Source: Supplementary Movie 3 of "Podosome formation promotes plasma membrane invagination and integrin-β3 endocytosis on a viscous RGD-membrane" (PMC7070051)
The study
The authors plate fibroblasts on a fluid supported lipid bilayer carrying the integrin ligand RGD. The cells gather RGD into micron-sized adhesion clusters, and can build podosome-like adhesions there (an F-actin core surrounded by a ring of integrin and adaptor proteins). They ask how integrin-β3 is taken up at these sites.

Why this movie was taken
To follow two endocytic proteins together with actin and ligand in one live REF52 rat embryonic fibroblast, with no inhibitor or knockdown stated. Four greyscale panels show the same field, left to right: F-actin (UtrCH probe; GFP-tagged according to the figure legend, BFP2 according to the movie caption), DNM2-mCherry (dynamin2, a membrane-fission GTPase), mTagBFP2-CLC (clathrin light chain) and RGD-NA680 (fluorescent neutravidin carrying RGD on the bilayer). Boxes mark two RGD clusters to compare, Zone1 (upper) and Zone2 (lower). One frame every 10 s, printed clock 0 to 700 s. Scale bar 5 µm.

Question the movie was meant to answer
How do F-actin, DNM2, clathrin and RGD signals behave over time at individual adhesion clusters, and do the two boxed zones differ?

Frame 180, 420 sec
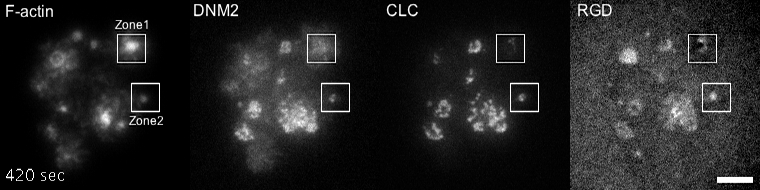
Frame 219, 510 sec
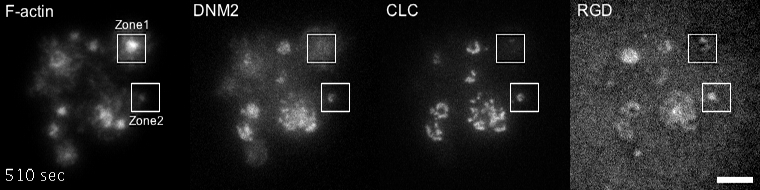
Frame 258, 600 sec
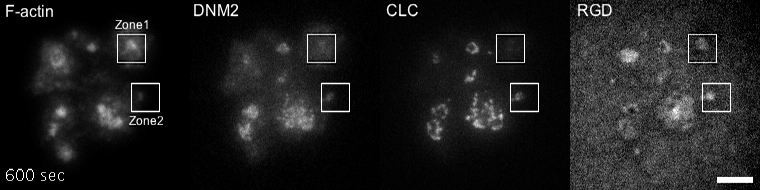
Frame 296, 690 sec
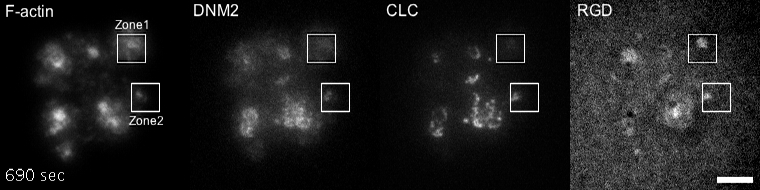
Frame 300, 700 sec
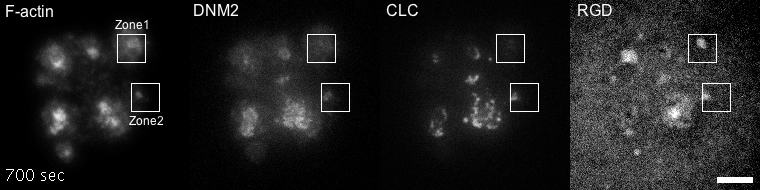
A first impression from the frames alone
RGD regathers on the former core site without visible clathrin. Seen: as Zone1 actin weakens from about 500 s, RGD refills the gap and sharpens to a compact spot by 690-700 s, rising above the bilayer, while clathrin stays nearly absent and clear elsewhere. Known: a mobile ligand should refill an open micron-scale gap quickly. Inference: the slow rise above bilayer level suggests active regathering by integrin, and clustered ligand alone may not be enough to recruit coats, or a refractory period or lag follows core collapse.

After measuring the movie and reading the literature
Ligand refills the old podosome core, little clathrin
When the actin core of one cell adhesion shrank, the ligand it had pushed aside gathered there again within about three minutes while the clathrin coat stayed mostly gone, which the source paper already reports and plots.

The event is real in one podosome, and the authors plotted it. Its cause is untested here: integrin, Dab2 and talin are not imaged and nothing was photobleached.

In Zone1 the growing actin core digs a hole in the ligand layer. RGD at the core falls from about 3x bilayer to 0.09x at 400 s. The core peaks at 480 s and is half-way down by 550 s, when RGD reaches half its final value; RGD passes bilayer level at 560 s and ends near 1.9x. The display gain drifts, but the rise survives division by background and subtraction of the rest of the box. 'Sharpens' is only partly right: area goes from 111 to 94 px, and integrated ligand recovers to about 40%.

Clathrin is low rather than provably absent. Its local excess falls about seven-fold, then rises from 5.1 to 10.3 while dynamin falls. This exceeds all 104 in-cell null sites, but raw clathrin over a wider area does not rise, so the return is small and uncertain.

Refill occurs in both other movies opened, but not at every core. Of cores that were ligand-depleted and then lost 40% or more of their actin, 5 of 10 ended above bilayer level: 1 of 3 in Movie 1, 3 of 6 in Movie 2, 1 of 1 here. Clathrin is not shown in those movies. At Movie 1's refilled core mean Dab2 rises, but only through one bright spot; the median falls.

The simplest account, inferred, is that core retraction lets mobile ligand back and integrin holds it. The carrier diffuses at about 2 µm²/s, so core release and binding should set the pace. Low clathrin may be ordinary lag: Dab2 trails new integrin clusters by 90 s or more and builds over 15 min, and the movie runs only about 140 s past bilayer level. One new RGD cluster in this cell also stays clathrin-poor, although its actin rises too. Talin exclusion and a true refractory period remain open.

The paper states that in phase II dynamin stays absent while RGD and integrin-β3 rise. Fig. 4a and 4b show this podosome with RGD back and clathrin dark; Fig. 4e averages nine or ten podosomes. Only the coat lag after collapse goes undiscussed, and one short recording cannot decide it. Interest is low.

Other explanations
1. Podosome-specific refractory period for coats (15%). For: clathrin low for about 200 s while RGD regathers; in Movie 1's collapsed core (n=1) the Dab2 median falls from 16.6 to 14.7 as RGD refills. Against: low clathrin also at one new RGD cluster; a weak local clathrin rise. Movie 1's Dab2 mean rises (17.8 to 28), but this is one bright spot that began before collapse, so I no longer count it against this rival.
2. Talin or residual actin keeps Dab2/clathrin off the refilled integrin (25%). For: Dab2 and talin exclude each other and talin rises as CLC leaves; core actin is still above start. Against: talin not imaged here.
3. Passive refill only (7%). Against: final RGD 1.9-2.2x bilayer at the core. For: the whole-cluster mean is only 1.16x.
4. Display scaling, bleaching or drift of a neighbouring cluster (5%). Against: survives background ratios and in-box subtraction. Partly for: part of the late spot may be the surviving upper ring fragment.
5. RGD held in folds or vesicles just above the surface (5%). Movie 2 shows RGD at 1 and 2 µm late in its podosome's cycle; no z planes here.

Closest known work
PMC7070051 (opened, source): the same podosome, the same RGD return with low CLC, plus integrin-β3 return; differs only in not discussing why coats stay low. PMC4846324 (opened, passages): same ligand bilayer; Dab2 absent from new integrin-β3 clusters for the first 90 s, present in only a subpopulation, excludes talin; clathrin recruited through Dab2; it concerns new adhesions, not collapsed podosomes. PMC3898747 (earlier podosome-like adhesions on RGD bilayers): not in the open collection. PMC6800454: seen in search only, not opened. Left as new: only the unquantified lag of coats after collapse, n=1.

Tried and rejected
Raw RGD brightness, rejected because panel gain drifts. Scaling as the cause, rejected by ratios and in-box excess. Clathrin bleaching, rejected because other clusters stay bright. 'Refill is general', narrowed: 5 of 10. Movie 1 Dab2 rise as evidence against refractoriness, withdrawn: median falls. Clathrin strictly 'absent', weakened by the local rise, but that rise is not seen in wider raw regions. Two other clusters here (y46 x97, y103 x62) lose clathrin late and have not refilled by 700 s, so give no second case. Local-maximum listing polluted by box edges, not used; one script failed and was rerun.

